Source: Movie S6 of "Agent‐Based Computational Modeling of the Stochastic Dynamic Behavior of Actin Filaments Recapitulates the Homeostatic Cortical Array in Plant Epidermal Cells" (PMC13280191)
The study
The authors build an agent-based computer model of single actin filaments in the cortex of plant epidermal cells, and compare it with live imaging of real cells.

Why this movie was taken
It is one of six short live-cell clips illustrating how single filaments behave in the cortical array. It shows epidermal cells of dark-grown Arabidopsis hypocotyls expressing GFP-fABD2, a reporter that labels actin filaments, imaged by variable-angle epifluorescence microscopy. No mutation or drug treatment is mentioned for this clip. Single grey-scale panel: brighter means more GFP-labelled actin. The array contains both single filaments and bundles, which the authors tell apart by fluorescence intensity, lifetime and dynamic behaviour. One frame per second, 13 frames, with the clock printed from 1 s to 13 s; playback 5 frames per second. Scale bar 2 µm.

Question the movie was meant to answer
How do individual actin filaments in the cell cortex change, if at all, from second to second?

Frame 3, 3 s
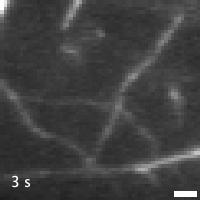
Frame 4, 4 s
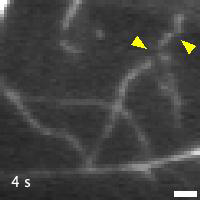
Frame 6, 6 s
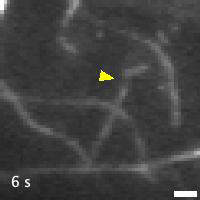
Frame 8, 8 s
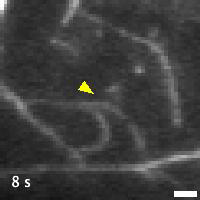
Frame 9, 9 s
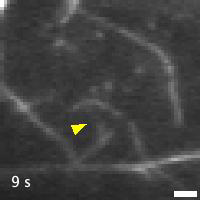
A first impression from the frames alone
The remnant gains contour length between two contacts as it buckles into a staircase and then a loop. Seen: at 6 s the stretch between the crossing and the junction is nearly straight, about 5 µm by eye. At 7 s it runs through two near-right-angle corners, and its path between about the same two contacts is roughly 1 to 2 µm longer. At 8 s it is a rounded loop. Merely freeing an upper end should let a filament relax or swing, not add path length between two contacts. Inference: filament was fed past the crossing from the fragment above, a myosin pushed it along its axis, or subunits were inserted at an anchored barbed end. Filaments elongating from anchored formins are known to buckle in vitro. If so, the compression came before the 8 to 9 s cuts and may have helped cause them. The notes attribute the movement to release but do not account for the extra length.

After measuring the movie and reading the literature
Severed filament buckles; real lengthening is not shown
In one filament in one cell, the piece left after a cut suddenly buckled, but because its attachment points also moved, the pictures cannot show whether it truly became longer.

The key test, whether the remnant lengthens between two fixed contacts, fails at its premise: the contacts move. Which filament makes up the short stem at the lower contact could not be settled, and motors, polarity and growth cannot be tested in this clip. Everything below is one event in one cell.

What is seen is a genuine buckle, in 1 of 1 remnant. After a long cortical filament is cut, its lower part is nearly straight at 6 s, stepped at 7 s and looped at 8 s, without drift. Movie S3 is a mirrored, rotated crop of the same cell and shows the same thing. Its lower corner is oblique, so the right angles in S6 partly reflect the 0.28 um sampling.

A path drawn to the bundle is about 1 um longer at 7 s in 2 of 2 crops (S6 5.83 to 6.79, S3 5.49 to 6.59 um). But the place where the remnant meets its companion filament moves about 1 um between these frames. Traced only to that meeting point, the change is between -0.3 and +0.4 um, within error. Bringing the ends of a fixed length closer would then suffice to bend it. I put this at about 40%.

Several measurements speak against it. The stem is brighter than the companion alone in 3 of 4 measurements, as if it held both filaments, though it is dimmer than their sum in 4 of 4. The total from upper tip to bundle is unchanged in S3 but rises 0.73 um in S6. If the bundle is the true lower contact, the ends do not come closer. The companion was already changing length beforehand in S3.

Sliding past the crossing fits the S3 exchange between upper and lower legs, but a bright spot on the upper piece does not move down. Growth at the root fits the rate of about 1 um/s but lacks polarity and a fixed contact. Entry from out of focus would need about 3 um of tilt.

No severed remnant buckles like this in the independent clips (0 of 4, by eye). The source paper shows the buckled remnant, uncommented, in Figure 1C at 7 s, and cites myosin-driven buckling as known. Motor-driven buckling followed by breakage is established in vitro (PMC3545444). What would be new, a real length gain, is not shown; that the buckle helped cause the later cuts is only inference. Raw, faster data with marks along the filament would decide it.

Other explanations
1. Sliding past the crossing, fed from above (about 20%). For: S3 upper leg 5.40 to 4.40 while lower rises 5.49 to 6.59, total constant. Smaller transfer in a check (upper -0.58 S3, -0.46 S6). Against: a bright spot on the upper piece stays within 3 px and does not move towards the crossing, in 2 of 2 crops; its distance to the tip falls about 3.6 to 2.7 um, as tip loss would give. The authors mark a cut at the upper kink at 6 s. The spot may not be a material mark.

2. Subunit insertion at a rooted barbed end (about 20%). For: about 1 um in 1 s is within source rates (1.25 um/s free, 2-2.25 um/s formin); stem brightness; stationary spot above with longer path below. Against: moving contact; no polarity information; severed ends rarely regrow; S3 total unchanged.

3. Entry from out of focus (about 5%). For: lower leg brightens 240 to 329 (S6), 306 to 390 (S3). Against: a straight tilt hiding 0.7-1 um needs about 3 um depth (geometry), yet the lower end was visible at 6 s.

4. Tracing or sampling error, including filament overlap (about 15%). For: 0.28 um grid, two crops disagree on total. Against: rise to the bundle in 2 of 2 crops.

5. Myosin pushing along the axis: no test here; compatible with several of the above.

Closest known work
Nearest opened: PMC3545444 (Vogel et al. 2013): in vitro myosin filaments compress, buckle and break membrane-bound single actin filaments. Same: buckling then breakage. Differs: purified system, visible motors; here one event in a plant cell with no force source seen.
PMC13280191 (source, opened): same movie; treats myosin-driven buckling and angle-dependent severing as known; does not describe this event.
PMC5969902 (formin under tension; not opened, abstract only): pulling, not buckling.
Cai et al. 2014: known only through the source's citation, not opened. Two guessed ids were not in the open collection.
Left as new: only a possible length gain during the buckle, which is not established.

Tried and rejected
Single traces gave a net tip-to-bundle gain of about 0.8-1 um; resampling gave +0.08 (S3) and +0.73 (S6). Half-maximum tip in S6: 11.90, 11.70, 11.18, 11.79 at 4-7 s, so +0.6 from 6 s but none from 4-5 s. Region fluorescence rises at 8 s but is contaminated. Stem as one or two filaments: inconclusive even after repeated placements. My first statement that the junction jumped 1.4 um with a wholly new stem was too strong; row profiles reduce it to about 1 um and allow a short stem before. I first took S3's constant total as proof of sliding; the stationary spot spoke against it. S2 arc tracing failed.

